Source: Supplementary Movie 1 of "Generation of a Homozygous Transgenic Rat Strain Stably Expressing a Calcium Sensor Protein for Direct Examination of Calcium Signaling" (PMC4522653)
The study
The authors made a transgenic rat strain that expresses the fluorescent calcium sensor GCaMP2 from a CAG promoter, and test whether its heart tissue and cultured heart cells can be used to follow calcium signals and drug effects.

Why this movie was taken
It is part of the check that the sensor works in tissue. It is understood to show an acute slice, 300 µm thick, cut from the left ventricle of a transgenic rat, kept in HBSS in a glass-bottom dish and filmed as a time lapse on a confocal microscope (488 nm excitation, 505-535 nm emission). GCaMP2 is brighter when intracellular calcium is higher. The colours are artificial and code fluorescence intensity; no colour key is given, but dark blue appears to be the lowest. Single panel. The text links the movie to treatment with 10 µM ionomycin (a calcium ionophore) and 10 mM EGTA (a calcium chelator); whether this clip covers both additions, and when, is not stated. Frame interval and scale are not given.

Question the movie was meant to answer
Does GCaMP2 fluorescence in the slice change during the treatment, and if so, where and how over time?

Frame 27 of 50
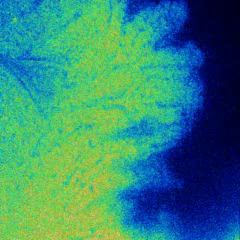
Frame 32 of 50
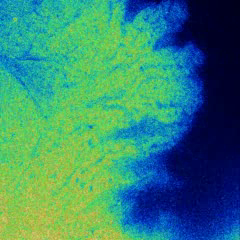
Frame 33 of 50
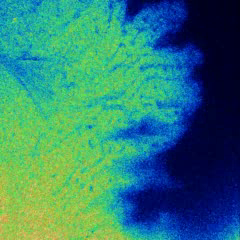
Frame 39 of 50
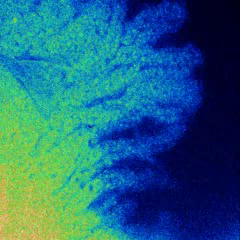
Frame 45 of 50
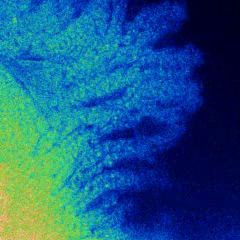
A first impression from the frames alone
The deep cleft separates two muscle regions that load and unload on different schedules. In the frames, the wedge levels off near frame 33 and then fades toward its starting level. Muscle just across the cleft keeps rising and is still strongly loaded at 49. The border is sharp at the cleft but graded toward the lower bundles. A drug diffusing uniformly from the cut edge should not step across one thin line. Inference: the cleft may be a connective-tissue septum or vessel that limits diffusion or electrical and chemical coupling, or it may carry solution to the wedge by a shorter route. A difference in thickness or depth, or much brighter baseline expression in the core, is the plain alternative, because a step already exists at frame 1.

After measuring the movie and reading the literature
Calcium rises together, fades unequally across cleft
In one rat heart slice, calcium rose at nearly the same time on both sides of a thin dark cleft, but after a calcium-binding agent arrived the muscle beyond it stayed bright longer; the fade slows from the cleft inward, and the cause is untested.

What cannot be tested comes first: this is one cleft in one slice and one movie, with no z-stack, tracer or stain. Cause is open.

The first reader saw a bright deep muscle region and a dimmer wedge on either side of a thin oblique cleft, and proposed that they load and unload on different schedules. I converted the false colours to a scalar, which follows the authors' traces in 5 of 5 tissue ROIs. Ionomycin arrives near frame 20 and EGTA near frames 31-32, so the wedge turning at frame 33 is the start of the EGTA phase.

Loading is matched. The half-rise step at the cleft has a median of 1.2 s (4 of 6 blocks positive), and changes sign with the intensity scale (5 of 6 and 1 of 6). A one-frame delay injected on the core side gave 5.8 s and 6 of 6. A difference under one frame is not excluded.

Unloading differs. The wedge keeps 0.11-0.18 of its gain, muscle 20-30 px beyond the cleft 0.69-0.83; the strip just inside fades nearly to baseline, so the difference builds up inward. The slope of the fade changes at the cleft more than at 8 of 8 placebo lines, on 3 of 3 scales. A step in fall time is less certain: 5 of 6 blocks on the calibrated scale, 3 of 6 on each other scale, and consistent only in the upper three blocks.

The contrast between a sharp cleft and graded bundles is mixed. The 0-to-0.7 retention ramp takes about 18-20 px beside the cleft and about 30-36 px past its tip, which favours the reader; a row-wise ramp shows no difference. Part of the sharpness is a brightness step present before any drug, in 6 of 6 blocks, 0.79 against 0.94 at the end.

My preferred account, about 60%, is a fixed brightness border where an outside-in fade front happened to be when filming ended. Against it stand the slope change and the narrower ramp. The cleft may carry EGTA or hinder it, but fall is not earliest on the line and the lower blocks do not show a step.

Fig 3A plots the unequal fade as ROI 2 against ROI 3 and 4, and the matched rise, without discussing the cleft. Slow drug entry and washout are known in brain slices, and uneven signal at cleavage planes in ventricular slices. What is left as new is only where the fade slope changes.

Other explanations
1. Cleft is a route bringing EGTA to its margins (about 18%). For: retention minimum on the line in the upper two segments, then a ramp inward. Against: 25% fall is not earliest there (wedge about 151 s, line about 160 s, core about 184 s); a dark gap losing stray light could make the minimum.

2. Septum or vessel slowing EGTA but not ionomycin (about 7%). For: slope change, and fall step in the upper blocks. Against: lower three blocks are mixed or negative, rise shows no step of a frame, and the 0-8 px strip fades nearly to baseline.

3. A border between two depths with different access (about 10%). Fits brightness step and fade slope; an abrupt depth step should also shift rise, which it does not by a frame. Needs a z-stack.

4. Sensor saturation slowing apparent fade in the brightest muscle; possible for ROI 4's plateau, not separable here (within the remaining 5%).

5. Display, splice or drift artefact: drift at most 0.5 px; 49 image frames against about 64 plotted points suggests dropped frames, which makes times scale-dependent.

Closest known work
Nearest: PMC4522653 (opened in passages, Fig 3A viewed): same slice, unequal fade by ROI. Left as new: only the fade slope change located at the cleft, n = 1.
PMC4045546 (opened in passages): neocortical slices, entry and washout delayed by passive diffusion and depth; same principle, no imaged front, different tissue.
PMC4551126 (opened in passages): ventricular slices, signal strength varies with cleavage planes; fits the fixed step, no drug front.
PMC6509068 (opened in passages): review; small molecules diffuse rapidly through 300 µm slices; no cleft effect in the passages read.
Not opened: PMC9971815, PMC5742703. No search returned a cleft acting as a timing boundary.

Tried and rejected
My first draft said the fade ramp is as narrow past the cleft tip as beside it and that no fall step exists; a check weakens both, so they are narrowed. Two-parameter time mapping fitted less evenly than a monotone alignment. A colour-free check used the green channel and frame numbers. Pooled step test hid the block pattern. Fall-time step in block 4 is negative (-10 s calibrated), and the one-frame injection leaves it negative (-3.8 s), so single blocks are unreliable. Drift and black last frame checked.

